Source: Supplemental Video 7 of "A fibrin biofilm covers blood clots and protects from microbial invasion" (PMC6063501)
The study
The authors examine what happens to fibrin where a clot meets the air, using electron and confocal microscopy, surface-pressure measurements, and bacterial assays in vitro and in mice.

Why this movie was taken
It is one of a set comparing fibrinogen, fibrin monomers and polymerizing fibrin near the air-liquid surface of a drop. This one is the fibrin monomer condition in a purified, cell-free system: human fibrinogen (1 mg/ml) preincubated with the peptide GPRP (5 mM), which blocks polymerization, then thrombin (0.5 U/ml) added to the drop. Green is Alexa Fluor 488-labelled fibrinogen (25 µg/ml) mixed in as a tracer. Laser scanning confocal, 40x oil objective, shown as a 3D rendering; methods give z-stacks of 29 slices at 0.7 µm every 60 s. Printed axes: X and Y 0-210 µm, Z 0-20 µm. Printed clock: 1 to 3,600 s.

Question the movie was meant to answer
When polymerization is blocked, how does the amount and distribution of labelled protein at and near the air-liquid surface behave over an hour?

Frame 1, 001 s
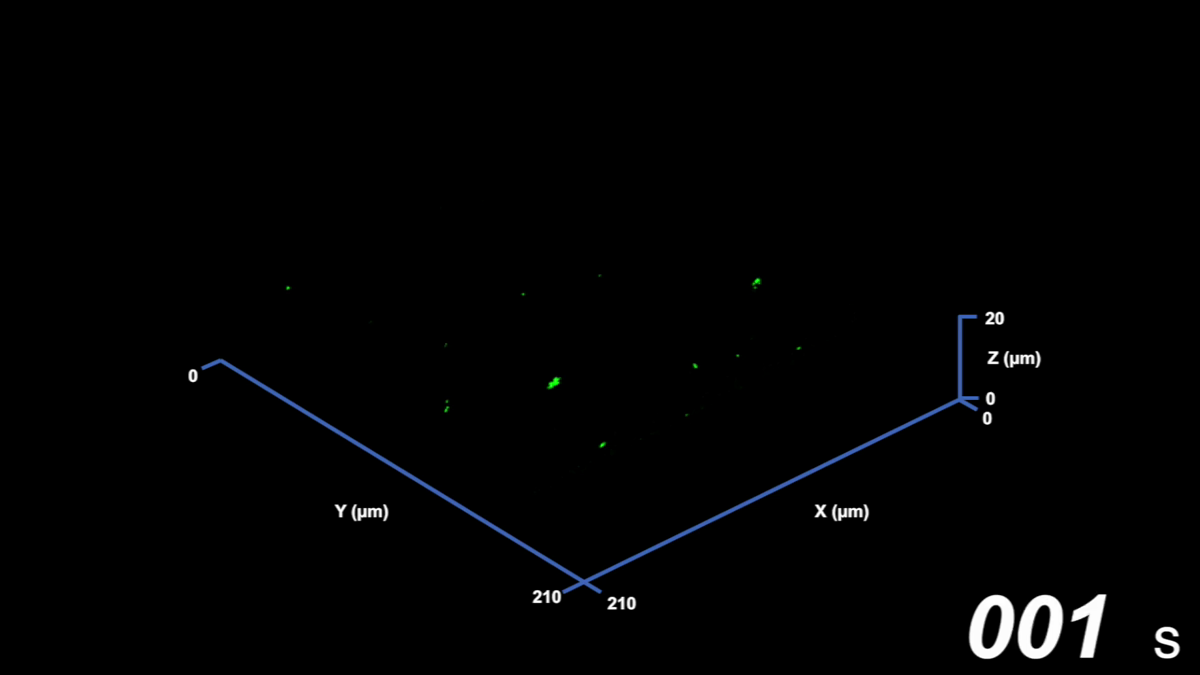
The drop holds human fibrinogen, a long three-lobed protein dissolved at 1 mg/ml, with a small Alexa Fluor 488-labelled fraction reporting where the protein gathers. Thrombin normally clips fibrinopeptides from fibrinogen's central region, exposing "knobs" that plug into holes on the end lobes of neighbouring molecules; the resulting monomers line up into half-staggered protofibrils, which bundle into fibres. Here GPRP, a mimic of knob A, already occupies those holes, so thrombin should still make monomers, but they should stay largely unable to link. Fibrinogen is also known to be surface-active and to adsorb at air-water interfaces, so the test is whether monomers accumulate at the drop's surface on their own, or whether building a film there requires polymerization.

At 1 s the system shows no assembled fibrin: neither fibres nor a continuous surface layer is visible, only about a dozen isolated specks, the largest a few micrometres across. These are probably small aggregates of labelled fibrinogen, perhaps present in the stock, since thrombin has had little time to act. The dark space between them does not mean protein is absent; dispersed tracer, or a thin adsorbed layer, could fall below the display threshold. How far cleavage has gone cannot be seen, because the label marks fibrinogen and monomer alike.

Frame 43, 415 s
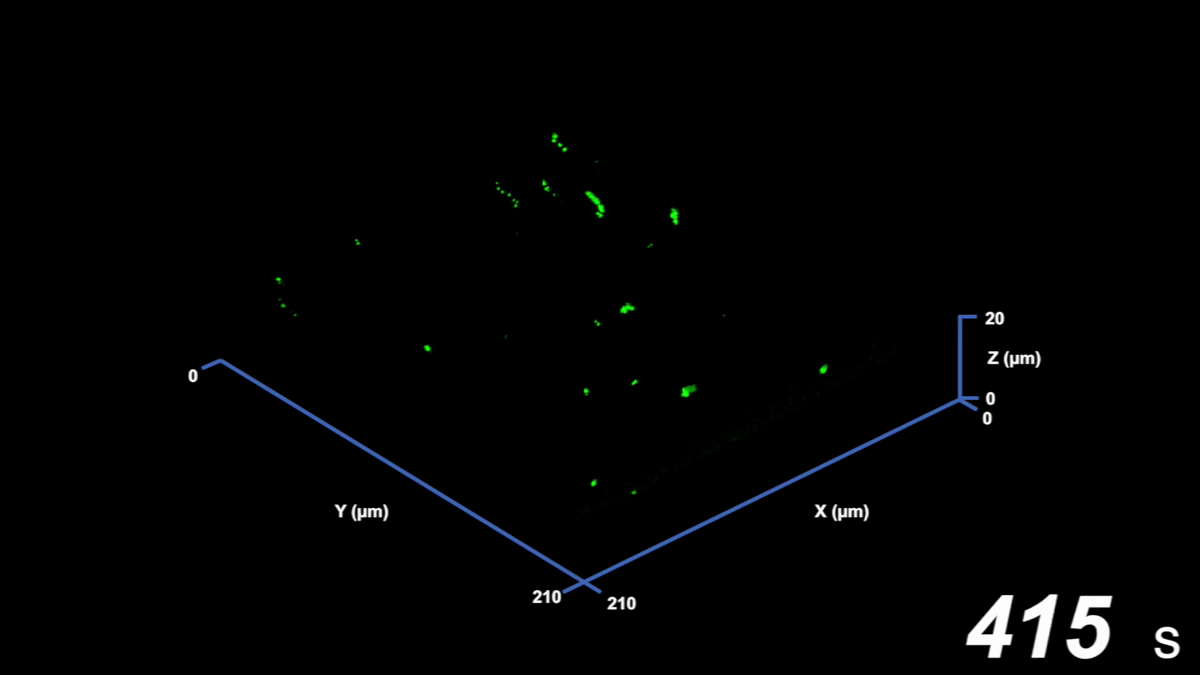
Thrombin has now had about seven minutes, yet the protein has built neither a fibre network nor a continuous bright film, which fits GPRP keeping the holes filled so that monomers cannot link. What did change is the aggregates: from about a dozen to roughly twenty, several of them larger, spread more widely and toward the X = 0, Y = 0 corner. They changed places at each new stack, so drop flow or evaporation probably carried some into the imaged volume; slow residual clumping could also contribute.

The short dotted rows need not be fibrils, because a speck drifting while the slices are collected would be drawn as a string of dots.

A very faint haze also appears along the Y = 210 side, as a thin line from about 90 s. It does not stay put: it sinks steadily, and two aggregates beside it sink with it, by several micrometres between about 170 and 340 s. The haze is therefore probably a labelled layer, perhaps protein at the drop's surface, that is shifting relative to the imaged volume as the drop evaporates or the focus settles. Fibrinogen and monomer would look alike here.

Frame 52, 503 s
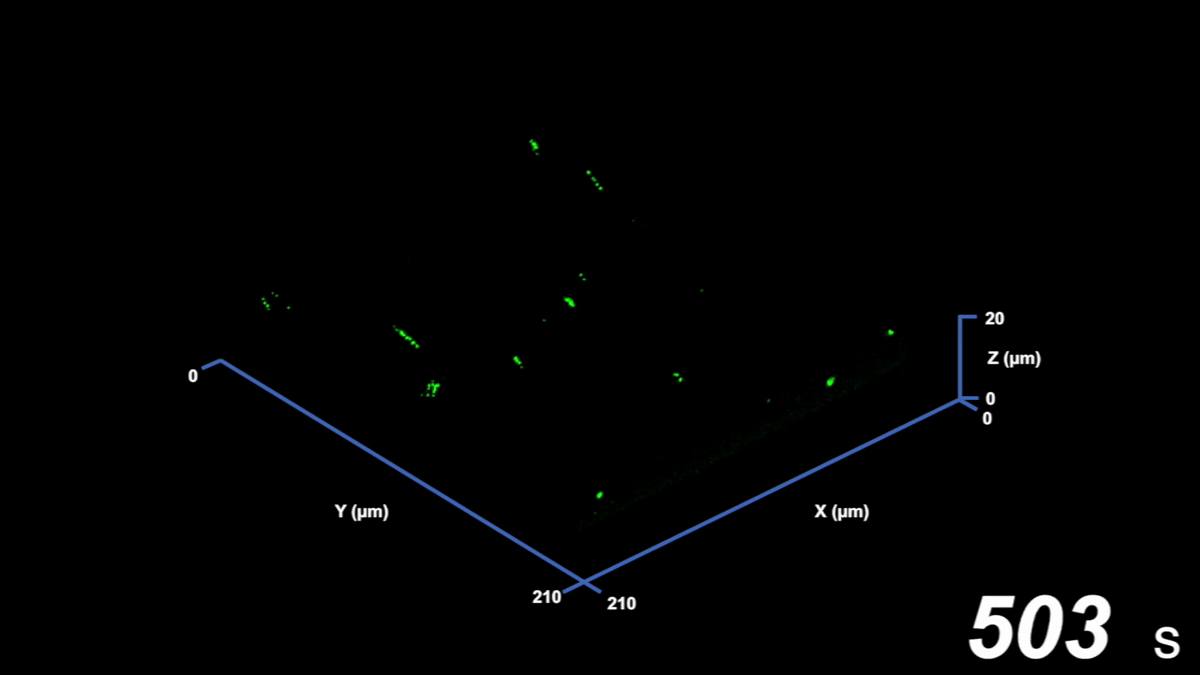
The aggregates still appear to be carried by the liquid, while the blocked monomers build neither fibres nor a bright film. Most aggregates have changed places more than once since 415 s, too far between stacks for individuals to be followed. Several of the dotted rows slant the same way, as expected if a shared current moves specks while the slices are collected. Their number has fallen from about twenty to about a dozen, so the earlier rise now looks more like traffic through the volume than progressive clumping.

Two specks beside the Y = 210 haze behave differently: they keep their spacing and creep a few micrometres in the same direction, along with the haze, which is slightly more continuous but still very faint. They are probably held in or near one layer, plausibly protein adsorbed at the drop's surface. Evaporation lowering that surface could move them together, as could focus or stage drift. The haze therefore fits weak adsorption without polymerization, but does not prove it.

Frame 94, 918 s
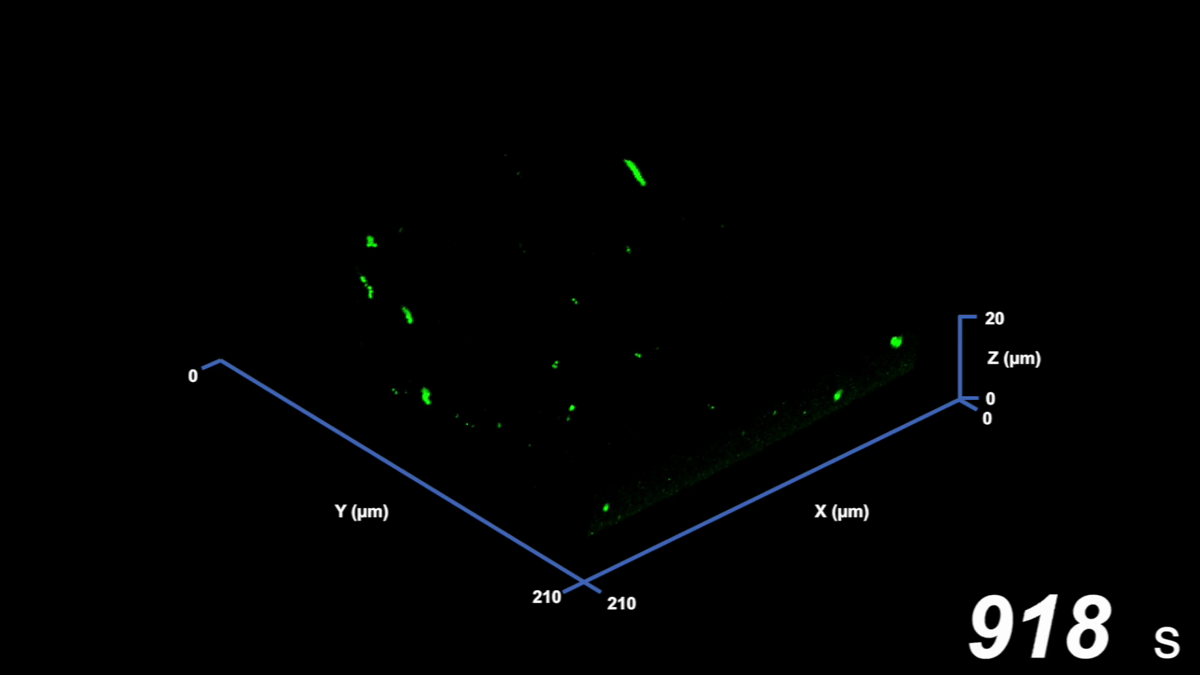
The blocked monomers still form neither a fibre network nor a bright film about 15 minutes after thrombin, but labelled protein becomes easier to detect along Y = 210. Its faint haze keeps sinking until it reaches the lower edge of the volume's face at about 840 s, then shows as a grainy, patchy band with tiny puncta, strongest along that lower edge. Three aggregates, not just the two I described, stay with the band and sink with it by perhaps 5-8 µm, in ever smaller steps. Layer and aggregates moving together favour a labelled layer shifting relative to the volume, as the drop evaporates or the focus settles. The brightening along the band also fits slow adsorption of fibrinogen or monomer, which needs no knob-hole linkage.

The aggregate near X = 0 enlarges clearly, mostly by about 760 s; it lies at the side of the volume, so it may be entering more fully, or collecting other aggregates.

Away from the band, aggregates keep changing places between stacks, so they are probably still suspended. Several now appear as solid, curved streaks rather than dotted rows. Slower drift during slice collection could explain this, so they are not evidence of fibres.

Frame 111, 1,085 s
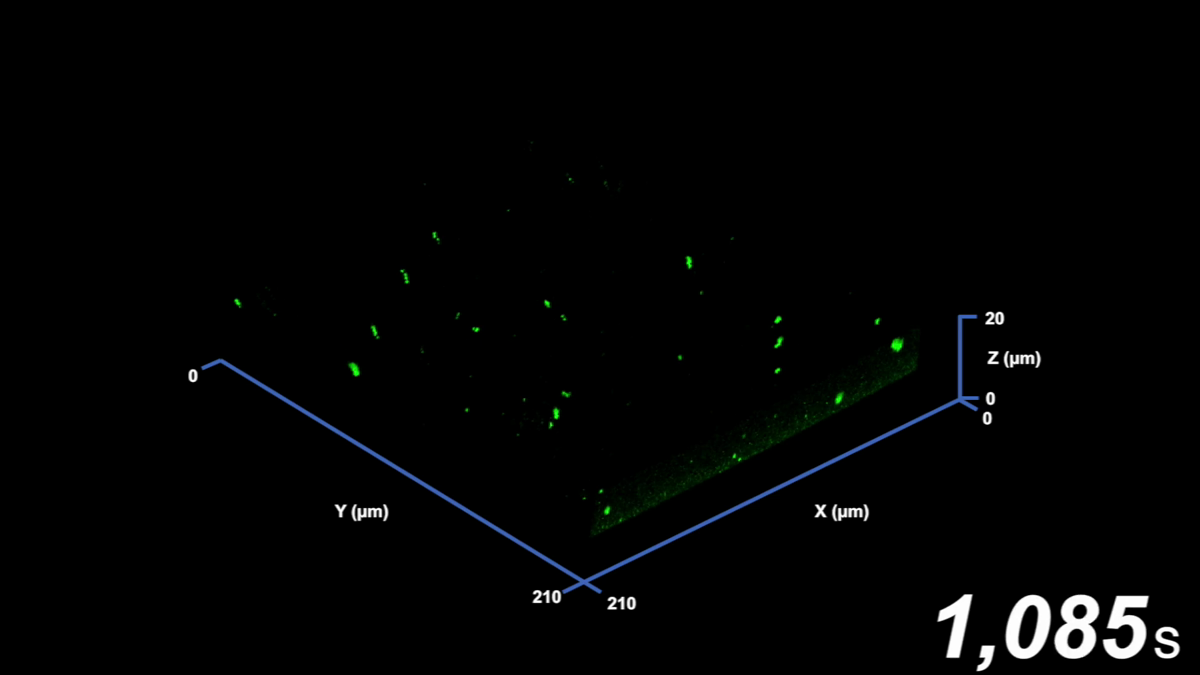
The blocked monomers still build no fibres, about 18 minutes after thrombin, but labelled protein keeps increasing along Y = 210. The band becomes brighter, more continuous and taller by 1,006 s, and now looks like a faint, steep sheet. The associated aggregates have almost stopped sinking, creeping together by only a micrometre or two, and stretches already visible at 918 s brighten. Accumulation in place is therefore becoming more likely than simple entry of a moving layer. It need not all be adsorption, because the sheet coincides with one face of the imaged volume and could also be a cut through liquid growing richer in labelled protein. It remains far dimmer than the aggregates and shows no fibrous texture.

A few smaller specks now lie close to the three aggregates, perhaps newly arrived.

Suspended aggregates are again redistributed, with about twenty now visible, mostly compact or short. They do not change from 1,006 to 1,085 s, but nothing else does either, so this is probably one stack held on display rather than arrested flow.

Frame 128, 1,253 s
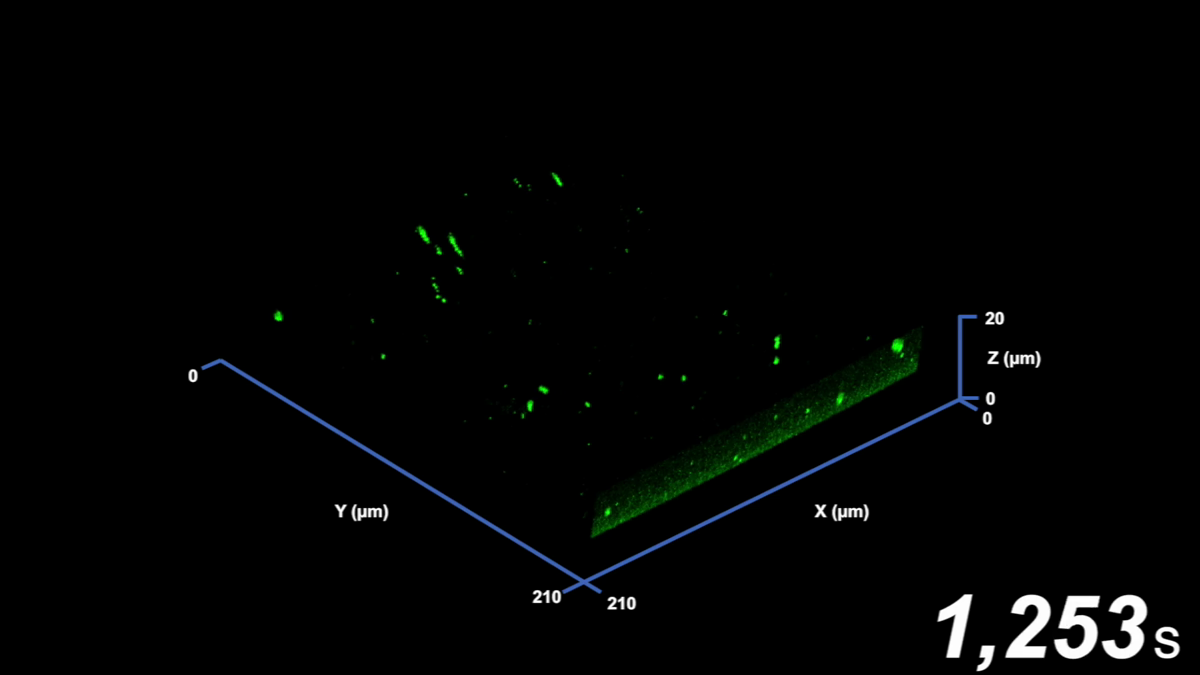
Labelled protein keeps accumulating in the Y = 210 sheet even though its monomers cannot link through the blocked holes. About 21 minutes after thrombin, the former haze is a continuous, finely grainy sheet, brightening in two displayed steps, by 1,115 s and again by 1,194 s. The three associated aggregates creep by no more than about a micrometre, so the sheet brightens almost in place, no longer by a layer drifting into the volume. Adsorption of fibrinogen or monomer would do this, but so would liquid growing richer in labelled protein, because the sheet's straight borders are where the imaged volume is cut, not true film edges. A similar sheet also develops in the companion movie of fibrinogen without thrombin, so it does not report cleavage or linkage. It shows no fibres and remains dimmer than the aggregates.

By 1,194 s, small specks lie beside the largest aggregate near X = 0 and elsewhere along the sheet; some aggregates may be lodging there.

Suspended aggregates change places again, with several parallel streaks now grouped well away from the sheet. Shared drift during slice collection still explains these better than fibre growth.

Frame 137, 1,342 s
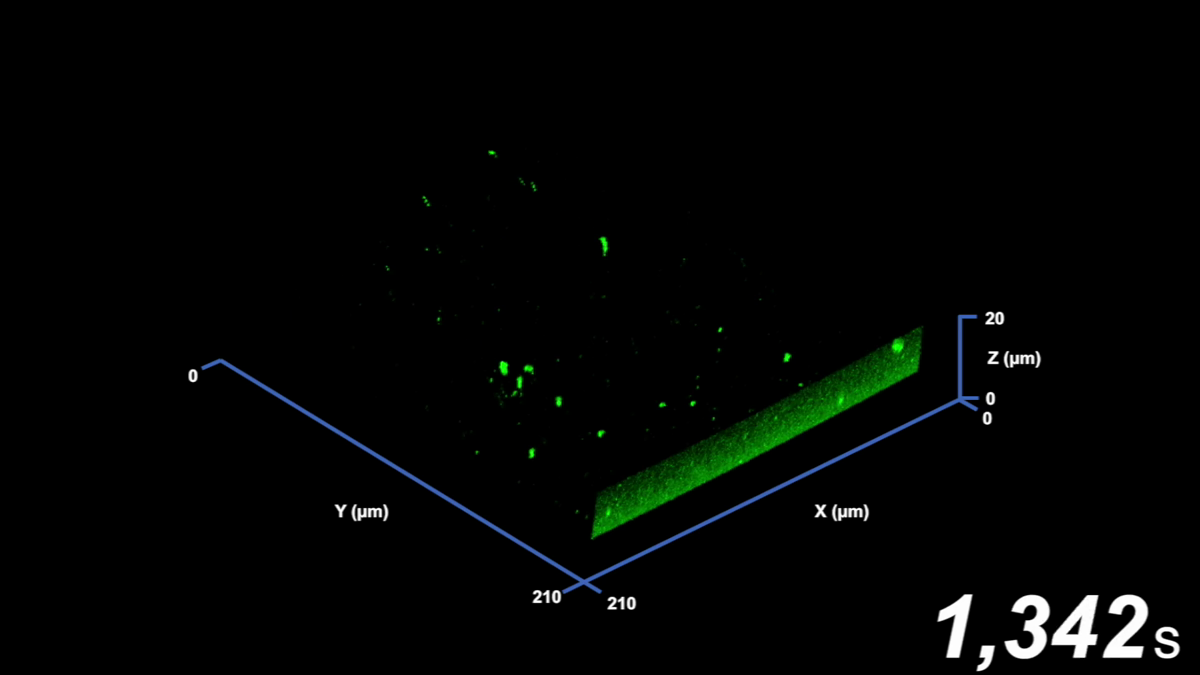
Labelled protein gathers faster in the Y = 210 sheet, still without fibres, about 22 minutes after thrombin. The sheet brightens modestly by 1,263 s, then more strongly between 1,322 and 1,342 s. It becomes more even, so many small puncta merge into the background as the signal between them rises. The aggregates cannot show whether all signal rose together, because the brightest are already at the display limit. The three associated aggregates hardly move, which supports accumulation in place. Still, the sheet lies exactly along one face of the volume, so a protein-rich layer of liquid there could look the same as protein adsorbed on a surface.

Some suspended aggregates near the sheet can now be followed, unlike earlier: a pair and two neighbours shift only a few micrometres per update. Liquid there is probably moving more slowly, perhaps from drag near the surface. Farther away, aggregates still rearrange, and the earlier parallel streaks are gone, confirming that those were transient drift traces rather than growing fibres.

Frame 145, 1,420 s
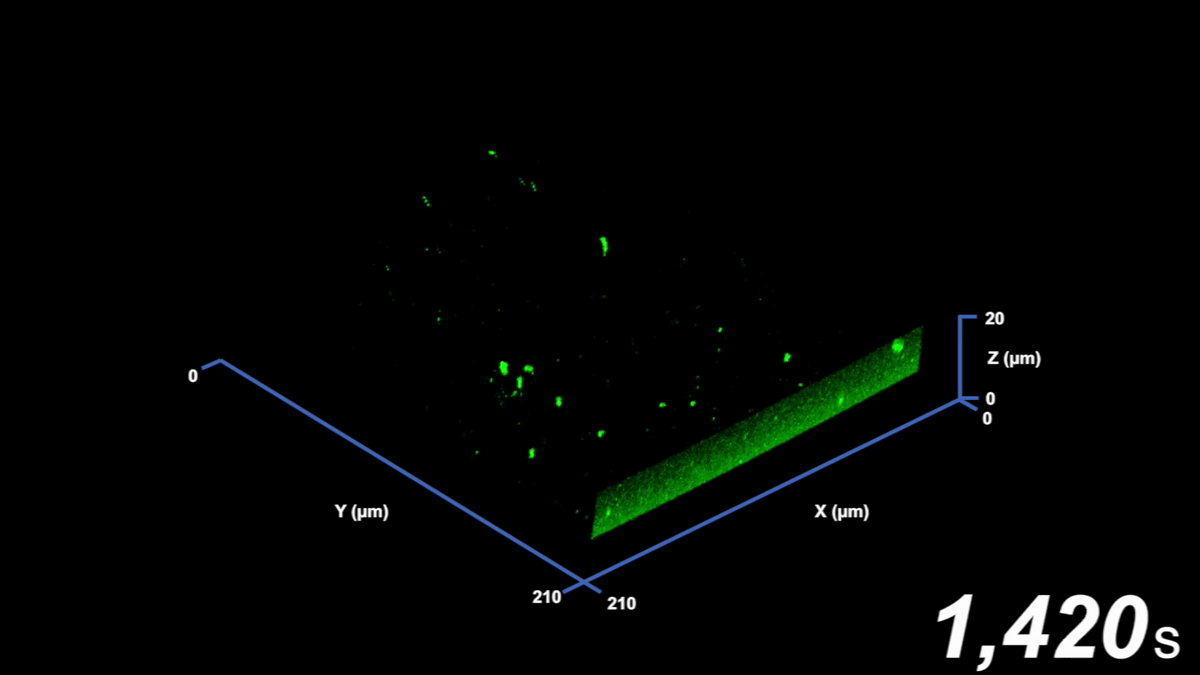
The protein shows no visible change between 1,342 and 1,420 s: the surface-associated sheet keeps the same brightness and grain, and no fibres appear. This does not mean adsorption has paused or reached saturation. Even the suspended aggregates, which the liquid had been moving at each update, stay exactly in place with the same shapes, so this is almost certainly one stack held on display, as at 1,006 to 1,085 s.

That also qualifies my last note: the strong brightening between 1,322 and 1,342 s was the arrival of a new stack, so it represents protein gathered over roughly a minute or more, not a 20 s burst. The step was still larger than the one before it, but whether adsorption is really accelerating, or a protein-rich surface is moving slightly into the volume, must wait for the next stack.

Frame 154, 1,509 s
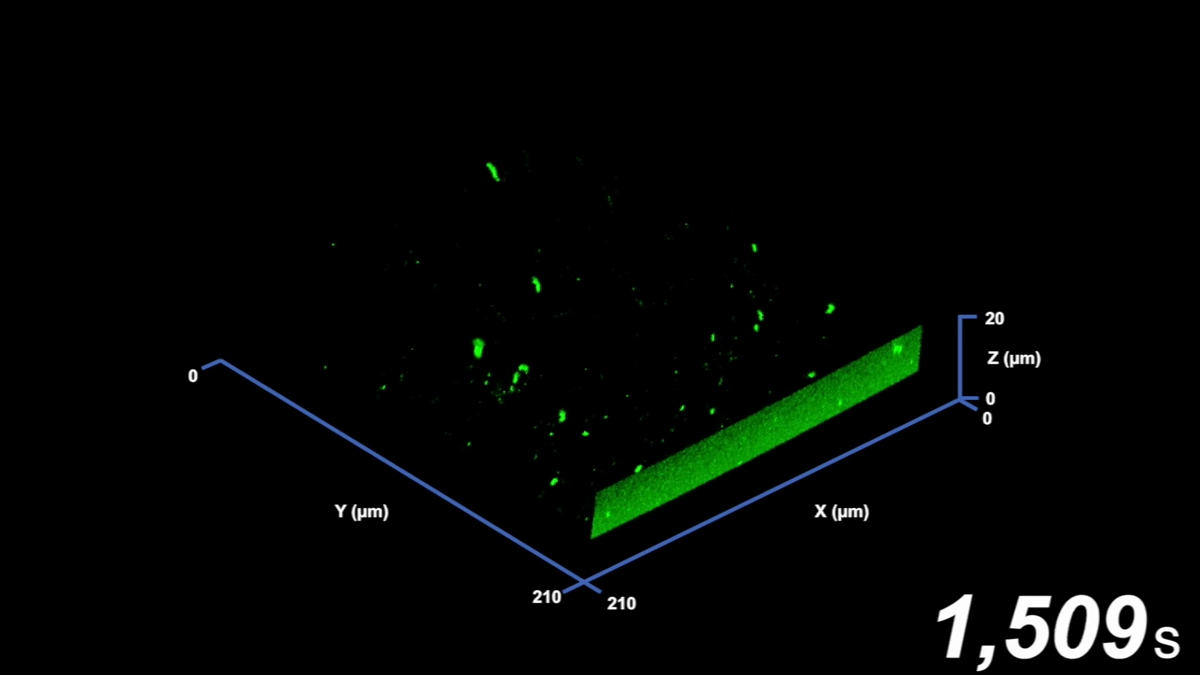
Labelled protein keeps building up in the Y = 210 sheet about 25 minutes after thrombin, still without fibres or mesh. The sheet brightens by 1,440 s, then strongly by 1,509 s, so the previous large step was not the end of the rise. The dimmer high-Z part catches up and the puncta blend in as the signal between them rises.

The largest aggregate near X = 0 holds its position to within about a micrometre. It looks smaller and patchier, but mostly because the sheet around it has brightened and hides its outline, so this is no evidence of dissolution or of a shifting surface. Accumulation in place remains likely, although extra faint specks in the liquid mean that a general rise in signal could contribute.

Several suspended aggregates near the sheet move roughly toward it, by about 10-20 µm over two stacks. Evaporation-driven flow could carry them, and would also resupply dissolved protein to the sheet.

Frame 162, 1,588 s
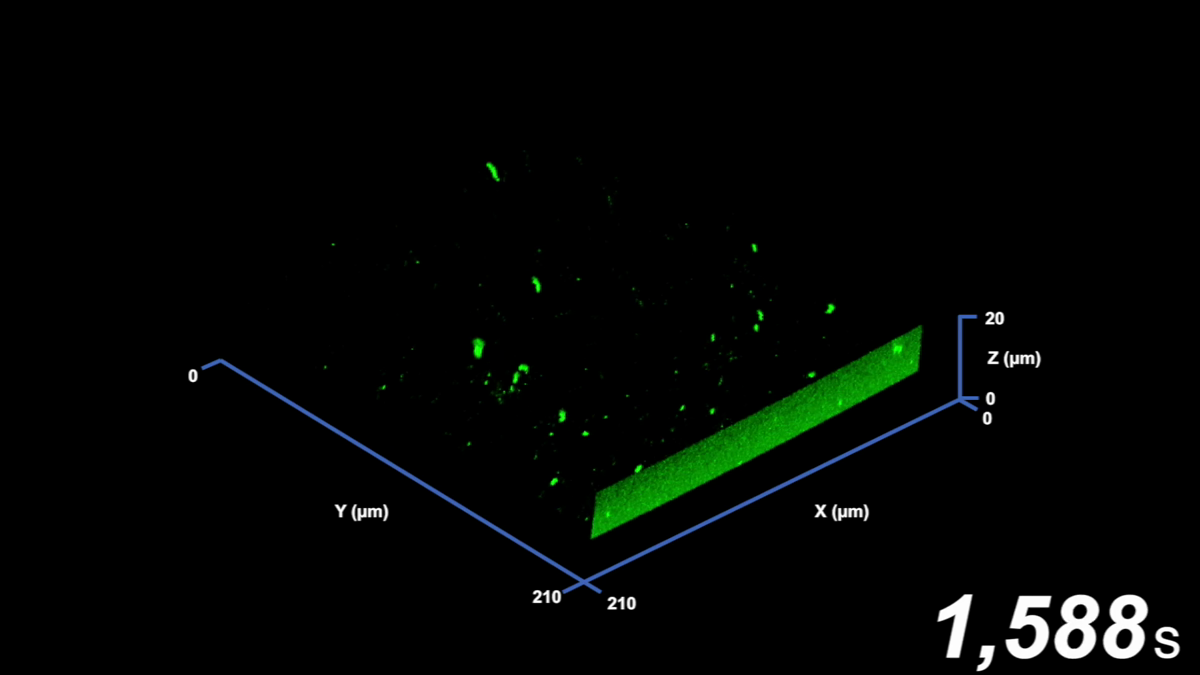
The protein shows no visible change between 1,509 and 1,588 s: the sheet at Y = 210 keeps the same brightness and fine grain, and no fibres or mesh appear. This is not evidence that fibrinogen or blocked monomer has saturated a surface. The suspended aggregates, including those that had been moving toward the sheet, also keep exactly the same positions and shapes, which freely drifting particles would not do for 79 s. One stack is being held on display again, as at 1,006 to 1,085 s and 1,342 to 1,420 s.

New stacks have been arriving regularly, about every 84 s on the printed clock, so their steps can be compared. The sheet's signal has risen at every one since about 1,000 s, but by unequal amounts, with two large jumps, at about 1,342 and 1,509 s. Smooth adsorption alone would hardly be so uneven; small changes in focus, position or display probably add to it. The next stack should show whether the rise continues.

